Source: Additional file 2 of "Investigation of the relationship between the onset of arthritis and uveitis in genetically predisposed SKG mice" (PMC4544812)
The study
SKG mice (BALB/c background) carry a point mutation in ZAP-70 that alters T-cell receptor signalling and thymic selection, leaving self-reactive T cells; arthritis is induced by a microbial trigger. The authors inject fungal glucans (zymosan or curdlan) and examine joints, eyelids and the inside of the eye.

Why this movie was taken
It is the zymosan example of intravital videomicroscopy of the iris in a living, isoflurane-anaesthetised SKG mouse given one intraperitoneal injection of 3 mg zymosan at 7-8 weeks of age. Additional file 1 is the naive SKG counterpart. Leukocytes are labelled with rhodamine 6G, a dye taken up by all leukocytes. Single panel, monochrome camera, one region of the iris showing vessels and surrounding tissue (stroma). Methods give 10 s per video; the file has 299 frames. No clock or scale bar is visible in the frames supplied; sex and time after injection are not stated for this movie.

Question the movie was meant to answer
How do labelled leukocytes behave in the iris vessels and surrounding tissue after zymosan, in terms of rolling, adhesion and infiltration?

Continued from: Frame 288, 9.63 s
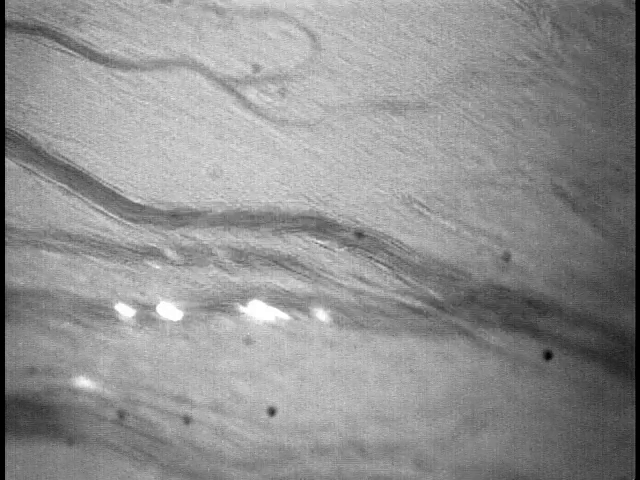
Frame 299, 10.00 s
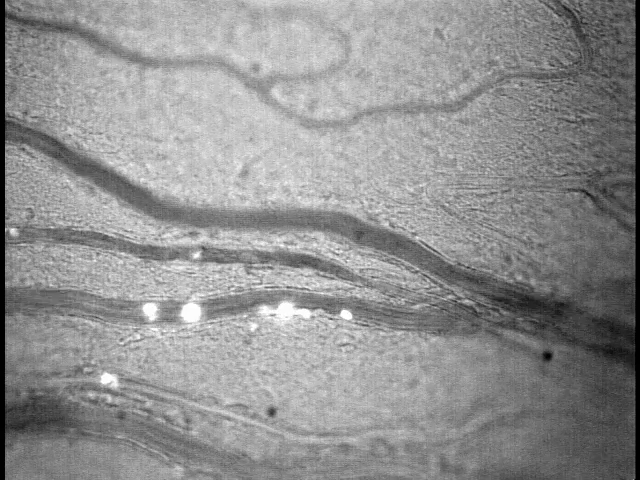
The leukocytes stay bound through this last eye jerk, and slow rolling continues at the edge of detection. From 9.77 s the lower-vessel cells keep nearly the same order and spacing, but the next large cell appears to gain a small fraction of a width on the pair. In the deeper vessel, the small body has caught up with the isolated cell, which now carries a second lobe.

At 9.70 s, red cells look grainy in both lower vessels while the bound leukocytes smear and the wide vessel stays smooth, which again supports motion matching. The thin vessel also turns grainy, so its blood probably runs the same way as the venules.

A small labelled spot lies just outside the lower vessel's visible wall, moving only with the tissue. It could be a leukocyte that left earlier, or one in an unresolved side vessel. No crossing is seen, so rolling and reversible adhesion remain the movie's clear findings.

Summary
In inflamed venules, leukocytes roll on selectins and can arrest through integrins; neither molecule is labelled here. Measured against fixed iris landmarks, most labelled leukocytes in the lower, adjacent and deeper vessels travel away from the vessel convergence for the whole clip. The largest leukocyte, its next large neighbour, one small cell in the adjacent vessel and the isolated cell along the deeper vessel each advance roughly five to six ordinary cell widths in 10 s, about half a width per second. Red cells in the adjacent vessel move about one width per frame, roughly sixty times faster, so bonds, not flow, set the cells' pace. The 7.1–8.4 s period is slow, partly shared creeping rather than stable arrest. A few cells do not move: the leading cell of the lower-vessel pair, and a wall cell and a dim body in the adjacent vessel. The pair's second member is a roller that jumped at 0.8–0.9 s and came to rest against the fixed cell by about 3.2 s. Detachment and recapture (2.6–2.8 s) and captures from the stream (4.2–4.5 and 6.0–6.3 s in the lower vessel, 5.2–5.5 s in the deeper one) can be followed through successive frames. The wide vessel, probably an arteriole, flows the opposite way and shows no clear adhesion. Perfusion continues.

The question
Partly. Rolling is clear: leukocytes outpace the tissue in two venules and in the deeper vessel, probably a third. Adhesion is supported but brief: the immobile cells stay within about a quarter of a cell width, one of them for all 10 s, yet the usual criterion for firm adhesion is often 30 s [PMC3414823, PMC3919751]. Infiltration is not shown: no leukocyte crosses a wall, the isolated cell follows a vessel, and the labelled spot outside the lower vessel could be an earlier emigrant or lie in an unresolved vessel. The naive SKG movie shows perfused iris vessels of similar size with no clear rolling or adherent labelled cell. That contrast fits a zymosan effect, but it is one clip each, and dye loading cannot be checked from the naive frames.

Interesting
First, several leukocytes roll at similar slow speeds while the pair stays, and the next large cell closes on it (2.58–10.00 s). Endothelial adhesiveness may vary along the venule, or the cells may differ in activation. In other beds slow rolling depends on E-selectin [PMC3919751] and partly activated β2 integrins [PMC8417109]. Tracking many cells through the same site, with E-selectin, P-selectin or integrin blockade, would separate these.

Second, the largest labelled body is much wider than its neighbours, rolls in a burst (about 4.6–5.1 s) and, late on, gains a smaller companion. It could be a leukocyte or leukocyte–platelet cluster that helps capture others, though bright dye can exaggerate size. My confidence is low to moderate. Confocal imaging with nuclear, Ly6G, CD11b and CD41 labels would tell.

Third, the eye jerks about every 1.5 s, probably with breathing, and red cells turn grainy in the venules as the tissue swings back against their flow (for example 2.21, 8.05 and 9.70 s). In several jerks, grains appear in the slower adjacent venule as the return begins and in the lower one when the swing is faster, as motion matching predicts, so no pressure-induced slowing is needed. Bound leukocytes stay attached through these swings. Whether breathing alters venular shear enough to affect capture would need faster, motion-corrected imaging with flow tracers.

